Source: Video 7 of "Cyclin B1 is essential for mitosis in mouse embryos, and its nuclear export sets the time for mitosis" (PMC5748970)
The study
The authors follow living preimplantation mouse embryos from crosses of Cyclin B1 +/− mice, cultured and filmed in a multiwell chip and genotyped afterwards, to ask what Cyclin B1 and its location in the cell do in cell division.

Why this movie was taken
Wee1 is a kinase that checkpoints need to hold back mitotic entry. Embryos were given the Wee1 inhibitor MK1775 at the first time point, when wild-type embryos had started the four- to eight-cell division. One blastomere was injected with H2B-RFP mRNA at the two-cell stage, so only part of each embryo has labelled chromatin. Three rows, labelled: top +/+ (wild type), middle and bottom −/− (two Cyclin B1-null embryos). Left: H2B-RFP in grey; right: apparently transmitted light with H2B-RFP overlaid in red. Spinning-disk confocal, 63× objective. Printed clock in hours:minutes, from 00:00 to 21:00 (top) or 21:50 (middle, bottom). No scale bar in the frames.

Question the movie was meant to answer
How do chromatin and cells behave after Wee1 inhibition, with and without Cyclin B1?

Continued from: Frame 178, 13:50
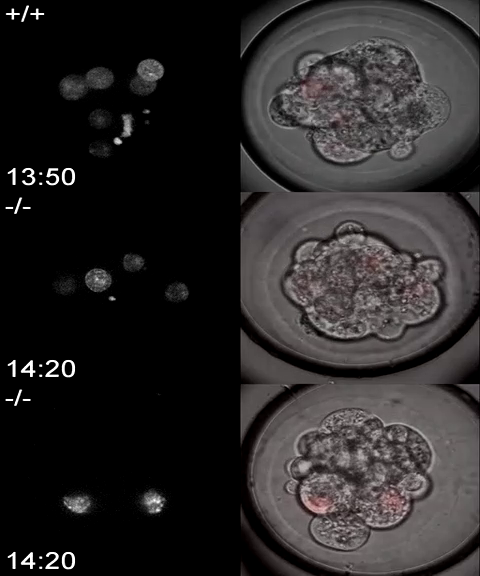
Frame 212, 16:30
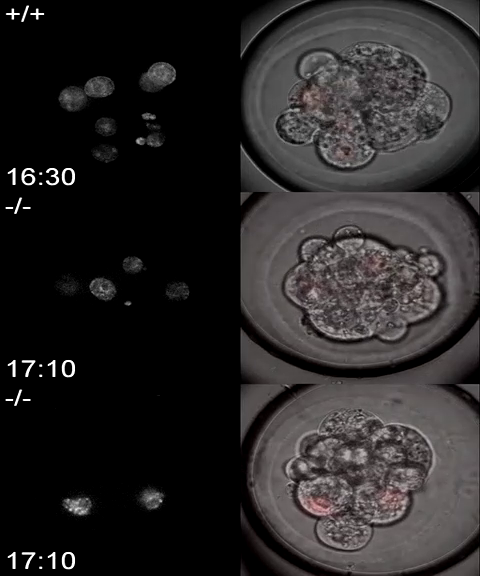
The wild-type blastomere in its second mitosis has finally left it, about five hours after its chromosomes compacted, but it did not divide them into two equal sets. Its bar of chromosomes was still present at 14:00. By 14:20 the bar had shortened into one dense mass with a fainter lobe at its side, and by 14:30 this had become a compact mass and a dim, diffuse patch. The pieces that already lay off the bar, one below and two above it, largely stayed where they were and became small rounded bodies. The largest mass has since dimmed and gained texture as it decondensed, while smaller bodies stay bright beside and away from it, consistent with one small nucleus and several micronuclei. Since most bodies correspond to groups that were separate before exit, envelopes probably formed around chromosomes that never congressed. That favours slippage, in which Cyclin B1 slowly falls despite an active checkpoint, over a multipolar anaphase that scattered them, although the main mass may have been partly pulled apart.

The other six wild-type nuclei remain in interphase, and neither null embryo has re-entered mitosis by 17:10 on its clock. The first keeps its separate micronucleus-like body; the second's misshapen, mottled chromatin persists without separating, consistent with a lasting stall.

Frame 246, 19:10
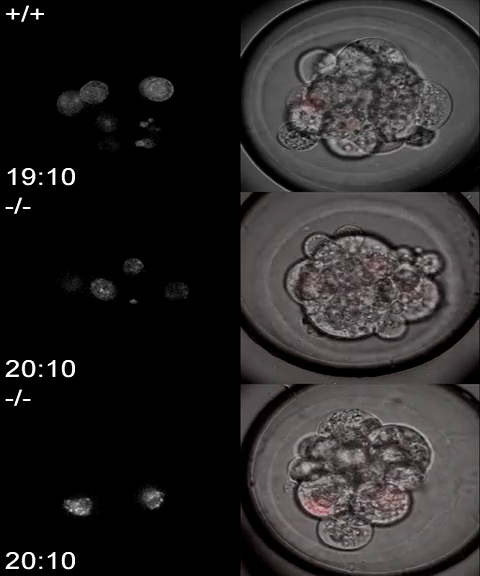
None of the labelled cells enters mitosis over these hours, so Wee1 inhibition still does not drive repeated cycles. Six of the wild-type cells are now 15 to 17 hours past their mitosis, longer than the roughly 9–12 hours that the eight-cell stage took in a wild-type embryo of a companion movie, so they are probably arrested rather than slow. DNA damage, failed replication or low cyclin could hold them, and the movie cannot separate these. In the wild type, the cell that left its second mitosis keeps its chromatin in several small bodies, which shift within the cluster but neither fuse into one nucleus nor recondense, as expected if each now has its own envelope. The paired nuclei on the opposite side have slid until they nearly coincide in projection; overlap is likelier than fusion, as a dim edge still shows behind the brighter one. Wild-type lobes and cells still move over one another without a smooth, compacted outline.

The first null embryo keeps its nuclei and separate small body, and the second's mottled chromatin hardly changes. The lobes of both null embryos, once mobile, are almost still, unlike the wild type's, suggesting that their cortical activity has declined, perhaps through arrest or deterioration.

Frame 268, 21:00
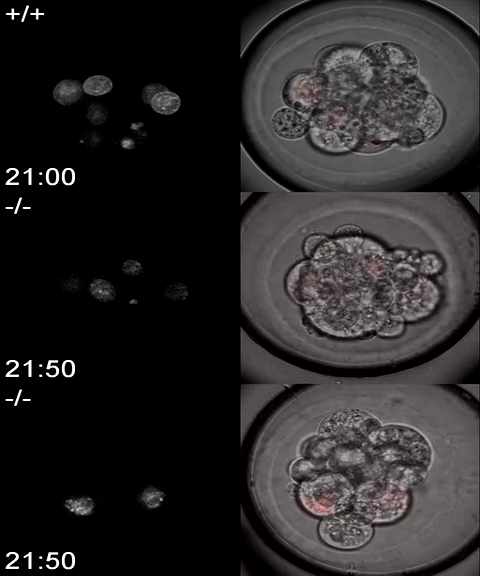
The labelled cells end the movie without another mitosis, so after one or two divisions, most of them abnormal, they remain in an interphase-like or stalled state despite about 21 hours without Wee1 activity. In the wild type, the nuclei that nearly coincided have slid apart into two distinct outlines, confirming overlap rather than fusion. Some wild-type nuclei look more textured, but their rounded outlines and the shifting cells favour focus over condensation. The failed second division still leaves several unequal chromatin bodies, so no single nucleus has been restored. Wild-type blastomeres keep moving and rounding at the surface, showing an active cortex but no stable compaction.

The first null embryo retains its oversized nucleus and micronucleus-like body; the second's mottled chromatin and lobes barely change. Together, Wee1 inhibition was followed by mitosis with or without Cyclin B1, but chromosome inheritance was often poor in both. In a companion movie, a null embryo filmed apparently without the drug kept its four nuclei intact for over 30 hours while its wild-type partner divided on, which makes release by MK1775 the likely cause of the null entries here. Other cyclins or residual maternal protein could supply the activity. One comparison embryo is not a matched control.

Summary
Cyclin-bound Cdk1 drives mitosis, and Wee1 restrains it by phosphorylating Cdk1. After MK1775, wild-type blastomeres that had already divided began entering mitosis by 00:20, probably prematurely, and all four had compacted chromosomes by 01:50. Two segregated around 02:00–02:10 and soon re-formed nuclei. The late pair stayed in mitosis about two hours, against 60–80 minutes reported for the second mouse mitosis (PMC5575289): one divided raggedly at 03:50–04:00, and the other apparently exited undivided by 04:30, its H2B signal never halving.

The null embryos began with two labelled nuclei each, their chromatin mostly coarse. One cell had gathered its chromosomes by 00:50 and all four had by 02:30. In the first embryo both cells split raggedly at about 02:50–03:00, giving one near-equal pair of nuclei, one pair with about a threefold difference in signal, and small bodies by 03:50. The second embryo's two cells apparently left mitosis without segregating, though blur limits this.

One wild-type cell, a daughter of the first clean division, re-entered mitosis at about 09:00, nearly seven hours after its anaphase. It took about five hours to exit, at 14:00–14:30, into several chromatin bodies. No labelled null cell visibly re-entered, and no labelled cell was in mitosis at the end.

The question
Largely answered for entry, partly for segregation. Cells of both genotypes progressed into mitosis after Wee1 inhibition (wild type 00:20–01:50; nulls 00:50–02:30), so zygotic Cyclin B1 is not strictly required under these conditions. Segregation was often poor in both: clean in two wild-type cells (02:10), ragged in a third (04:00), apparently absent in a fourth (04:30), ragged in both cells of one null embryo (03:00) and apparently absent in the other (04:20). Null blastomeres also broke into lobes and fragments, far more than wild-type ones.

That the brake was holding the nulls back is likely. In a companion movie (Video 6), a null embryo apparently without the drug kept four intact nuclei from about 5 to beyond 39 hours, while its wild-type partner went on dividing. It is one embryo, with a different reporter, so it is not a matched control; maternal protein may also persist here. Two null embryos and blur after 03:50 prevent a firm comparison of segregation.

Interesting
1. Most null nuclei already had coarse, patchy chromatin at 00:00, and three of four were clumped at the rim by 00:30. They may pause in late G2 or early prophase, perhaps with Cyclin A2–Cdk activity. Moderately sure. Test with phospho-histone H3, lamin and EdU staining in untreated nulls, then Cyclin A2 depletion.

2. One wild-type cell spent about five hours in its second mitosis (09:00–14:20) while six labelled nuclei stayed in interphase. It came from a clean-looking division, so failed division is not the reason; its early re-entry, and the chromatin pieces beside its mother's plate, point to damaged or under-replicated DNA. The pieces lying off its plate before exit became the separate bodies after it, which favours slippage. Sure of the delay and lineage, unsure of the cause. Test with γH2AX, EdU, tubulin and pole markers, and Mps1 inhibition.

3. Null blastomeres became lobed and fragmented out of step with their labelled chromosomes: an unlabelled cell of the second embryo from 00:30–00:40, the whole first embryo from 02:20–02:50, and the second embryo's late entrant from 03:10, while still condensed. Cortical contraction may thus run without successful segregation. Toxicity is an alternative; low to moderate confidence. Test by imaging myosin II, RhoA activity and membrane in treated and untreated nulls, with all cells' chromatin labelled and a viability dye.

